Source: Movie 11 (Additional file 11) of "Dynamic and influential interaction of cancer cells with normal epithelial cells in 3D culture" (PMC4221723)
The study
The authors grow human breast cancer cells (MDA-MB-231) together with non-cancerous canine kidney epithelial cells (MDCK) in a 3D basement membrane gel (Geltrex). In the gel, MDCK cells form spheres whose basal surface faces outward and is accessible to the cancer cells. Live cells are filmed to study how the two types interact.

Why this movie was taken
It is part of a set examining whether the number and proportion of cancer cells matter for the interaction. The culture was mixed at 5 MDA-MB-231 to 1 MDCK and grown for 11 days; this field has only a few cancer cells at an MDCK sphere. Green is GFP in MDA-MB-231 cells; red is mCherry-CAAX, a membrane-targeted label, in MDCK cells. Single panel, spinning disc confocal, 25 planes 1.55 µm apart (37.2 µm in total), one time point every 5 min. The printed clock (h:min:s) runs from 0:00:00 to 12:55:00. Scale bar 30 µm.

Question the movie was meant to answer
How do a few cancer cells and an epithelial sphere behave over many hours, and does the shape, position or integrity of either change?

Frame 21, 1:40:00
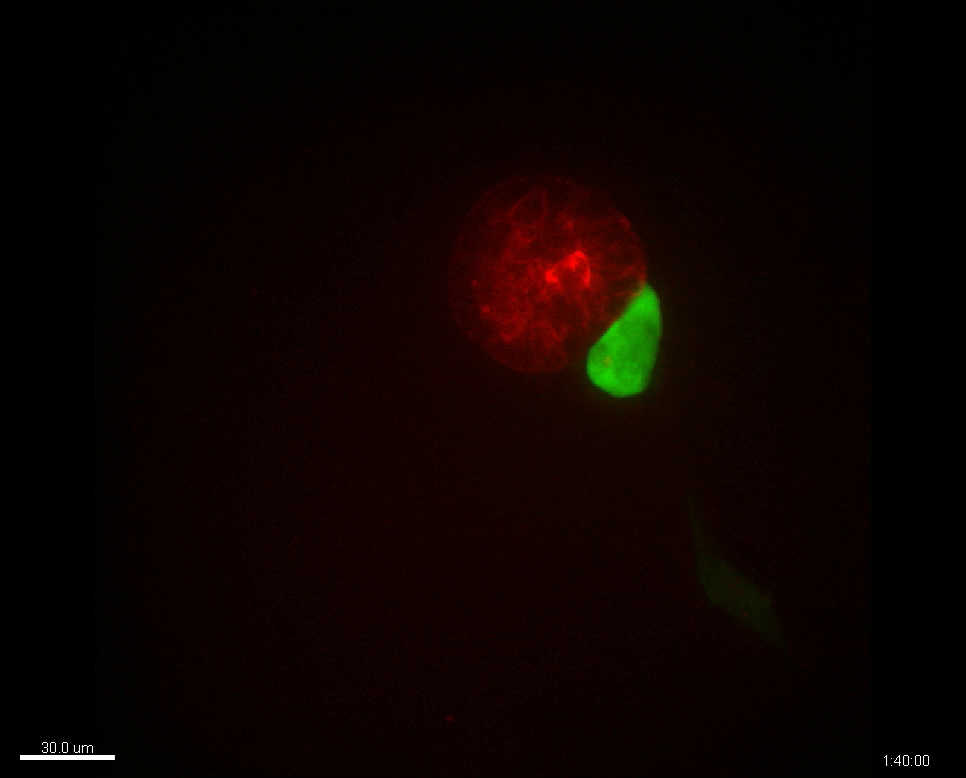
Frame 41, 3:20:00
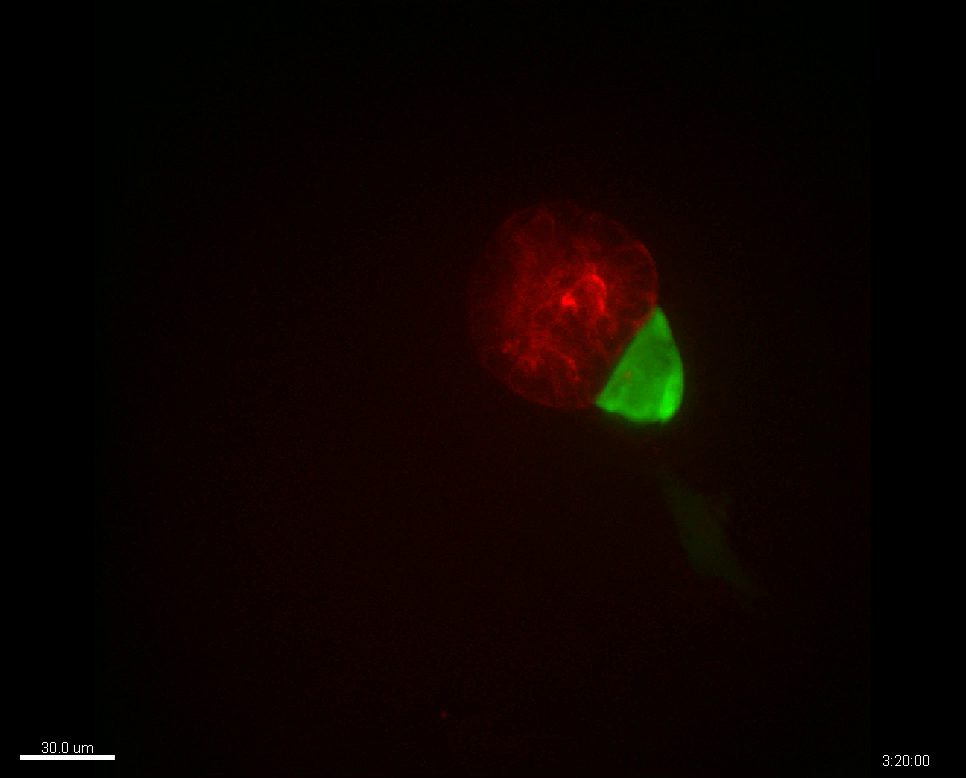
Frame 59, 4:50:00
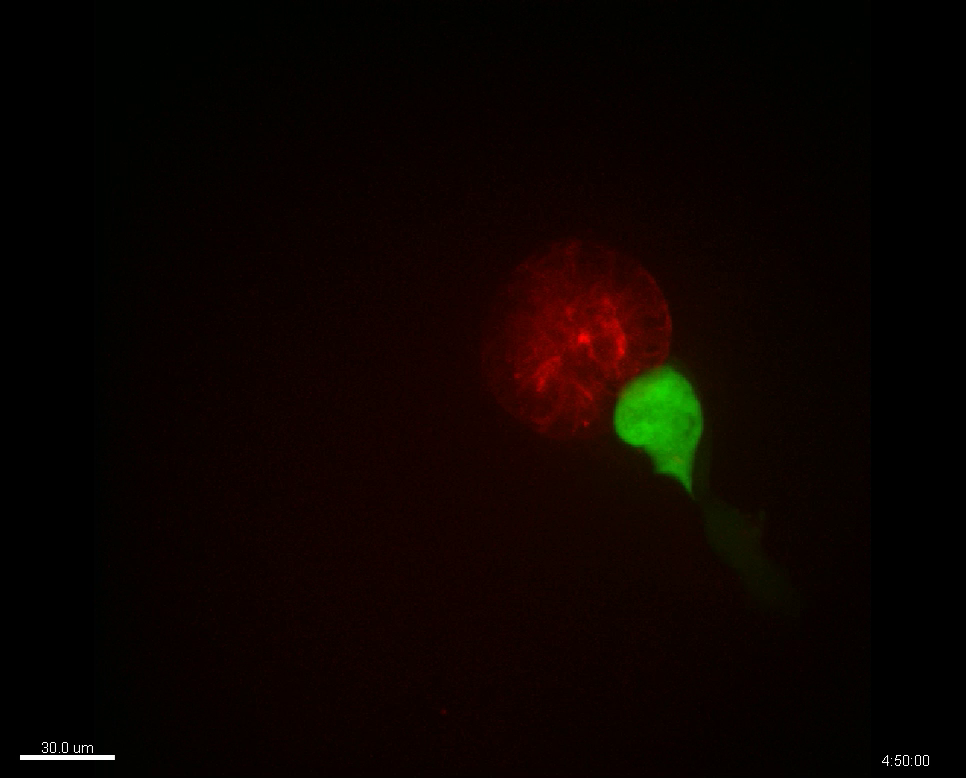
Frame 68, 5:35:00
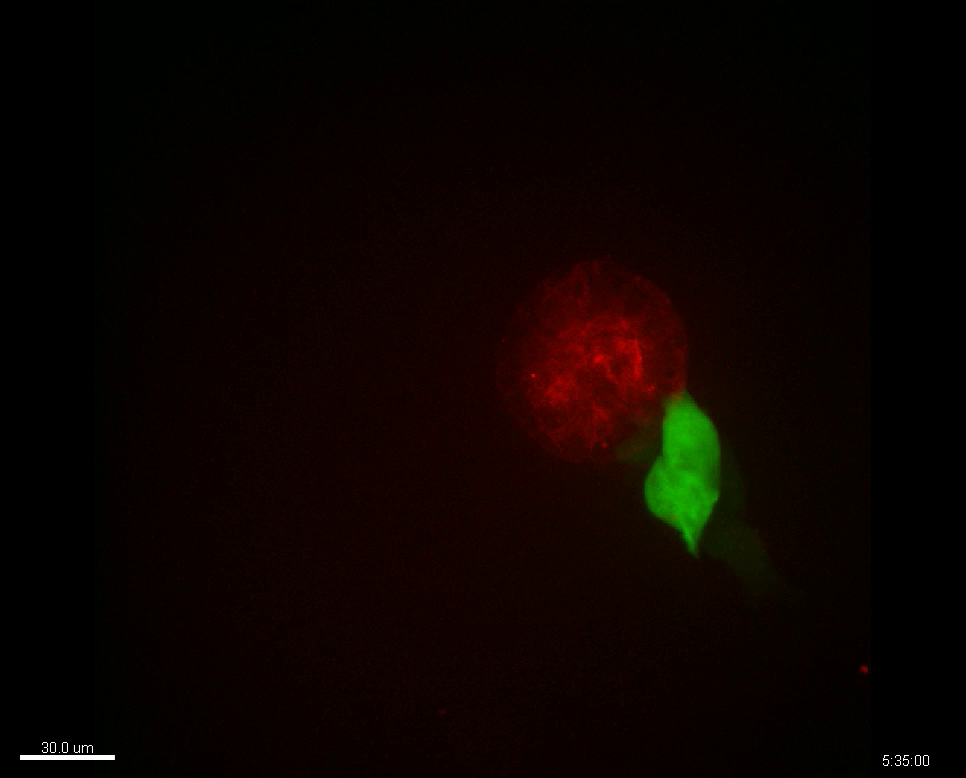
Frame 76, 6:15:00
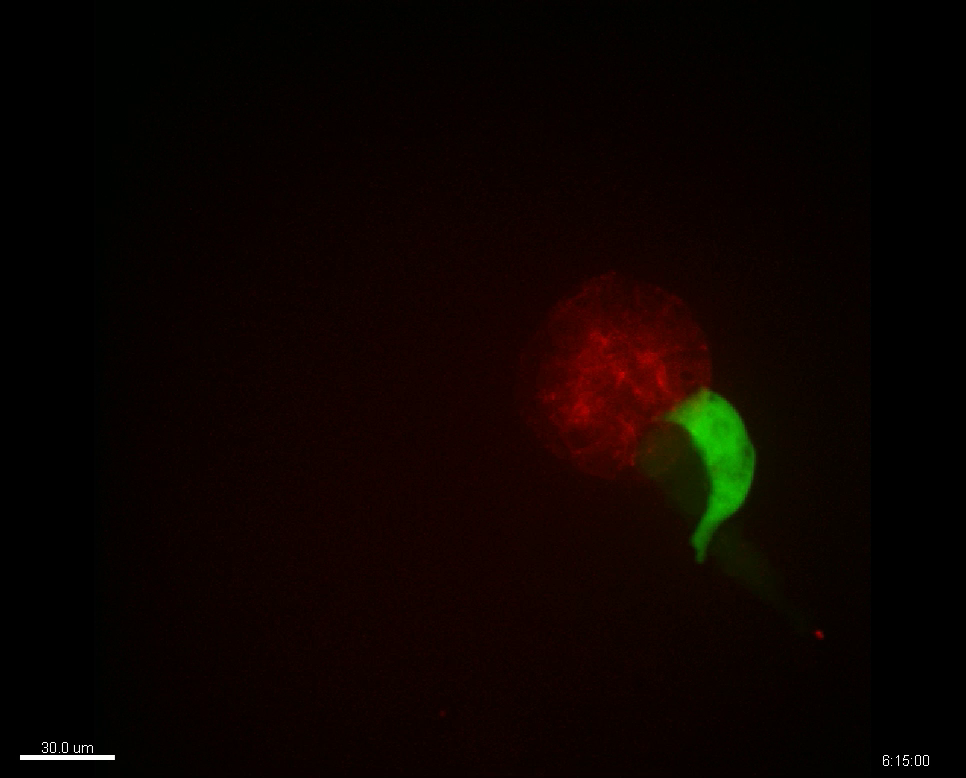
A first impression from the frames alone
An intact epithelial sphere travels about 100 µm toward a few cancer cells, in bursts, and continues after the main attached cell fragments. Seen: the sphere is displaced by more than its own diameter toward the cancer-cell side, with stalls, small slips back and renewed advances. The distant speck moves far less. Advance does not track the bright cell's grip: it stalls during the long cupping hold and resumes after fragmentation. Inference: the drive is probably shared by dim cells, stored matrix tension or the epithelium itself, not one pulling cell. A sphere this size being relocated by about three cells would show that collective displacement does not need many cancer cells.

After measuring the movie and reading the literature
Epithelial ball travels toward a few cancer cells
In one movie, an epithelial ball about 60 µm wide moves roughly 100 µm in 13 hours, in bursts, toward three cancer cells; pulling by those cells is the likeliest cause but was not tested.

What is untested comes first: no cancer-free sphere, beads, cell ablation or contraction block exists in these files, so the cause of the movement is inference. The case is one sphere in one movie.

The movement itself is real. An edge fit gives 102 µm of in-plane displacement in 12.9 h for a sphere 63 µm wide, and its exposed rear edge agrees. A cruder track gives 78 µm with the same rhythm. There are four bursts of 25-34 µm/h, separated by stalls and small slips. The longest late stall coincides with the bright cancer cell cupping the sphere; advance resumes as that cell fragments.

It is not mainly stage drift. A speck at lower left moves under 4 µm until frame 112 and about 14 µm by the end. A second speck, beyond the cancer cells, moves about 23 µm toward the sphere around the first large burst, then recoils. Two ends converging is what contraction between them would give. But this is clear in one of four bursts; in the others the speck moves about 3 µm inward, shows no clear inward motion, or moves about 3 µm outward.

Brightening the green channel shows three cancer cells: the bright one, a dim one on the sphere, and a dim spindle cell 110 µm away along the path. Pulling by these cells against the gel is the best reading, at a little over half. Several facts count against a simple chain. About a quarter of the travel comes before, or as, the bright cell meets the spindle cell, and about a quarter after the bright cell dies. A gap between them is visible just before the second large burst. The dim cell also shifts, so it is no fixed anchor. Unseen cells, gel remodelling and movement by the sphere itself remain open.

The paper does not mention this journey in the passages read. Figure 3I is cropped around the sphere, which hides it, and the text discusses only the bursting cell. It does report the same kind of event with many cancer cells: a sphere drawn to a stream, and one retracting with a protrusion. I see both in the pixels, two of five movies opened. Outside the paper, a few contracting cells are known to pull tumour aggregates together in Matrigel (PMC4366230). What remains new is small: a normal sphere as cargo, about three cells, a measured burst pattern, and persistence after one cell fragments.

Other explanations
1. Stage drift or uniform gel flow: under 5% for the whole effect. For: speck 1 shifts (-5, +13) µm late. Against: speck 1 is within about 4 µm to f112 while the sphere moves 73 µm, and speck 2 moves oppositely in the first large burst. May add up to about 14 µm late.

2. Local gel remodelling, or unseen cells outside the field pulling: 20%. For: advance before contact and across the f101-103 gap; late speck 1 drift; the right field edge is close. Against: inward excursion and recoil of speck 2 points to the visible cells, once.

3. Sphere moves itself (rotation or crawling): 15%. For: movement after fragmentation, stall during the cupping hold. Against: direction toward the spindle cell; converging speck. Rotation was not measured.

4. Chemoattraction: 5%. For: direction. Against: opposite speck motion; the paper leaves it open.

5. Bright cell alone pulls: 5%. For: it leads the sphere throughout. Against: it needs an outside hold, and movement continues after it fragments.

6. Tracking artefact: under 3% for the whole effect. Trailing edge agrees; the crude track still gives 78 µm.

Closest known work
NEAREST: PMC4221723 (source, opened). Same cells and gel; already reports MDCK spheres drawn to many-cell streams or aggregates. Left as new: one case with about three cells, measured distance and bursts, and continuation after one cell fragments.

NEAREST OUTSIDE: PMC4366230 (opened, passages). In Matrigel, 'facilitator' and 'probe' cells touch end to end and contract with enough force to pull a smaller tumour aggregate to a larger one. Same: a few cells moving a multicellular body in basement-membrane gel. Different: cargo is a tumour aggregate; non-tumorigenic aggregates did not coalesce; here the cargo is a normal epithelial sphere and the cable is not proven.

PMC6590889 (opened, but only a methods passage returned; abstract start): fibroblasts speed MDA-MB-231 coalescence by direct physical interaction. Different cell pair.

Abstract start only, not opened: PMC5640679 (fibroblasts pull and stretch basement membrane); PMC4607978 (tumour clusters aggregate, modelled as chemotaxis); PMC4741718 (normal mammary cells induce protrusions and contractility in carcinoma cells).

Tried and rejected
Threshold-mask centroid and circle fit: radius shrank from 133 to 101 px; replaced by a radial-edge fit.
First speck 1 track: wrong start, followed noise; redone.
Stage-jump test: sphere steps correlate weakly with speck 1 (r 0.20, 0.11) and, after smoothing, negatively with speck 2 (-0.26, -0.55); unsmoothed speck 2 values are near zero and -0.26. Common drift rejected as main cause.
Speck 2 as a pull gauge for every burst: rejected, clear in 1 of 4.
Cross-correlation distance, 78 µm: kept as the lower bound.
Movie 5: MDCK body still for about 30 frames, then about 60 px to the stream (its length about 37 px); four blurred reference bodies shift 12-22 px in different directions. Late red mask breaks up; no speed claimed.
Movie 4: MDCK moves (-54, -43) px; two references move (-28, -9) and (-21, -8) px, so about 45 px is relative. The automatic scale-bar reading failed; no micrometre value claimed.
Movies 10, 9, 6: by eye only.
Not measured: rotation, movement in depth, cell-by-cell identity of the dim cells.

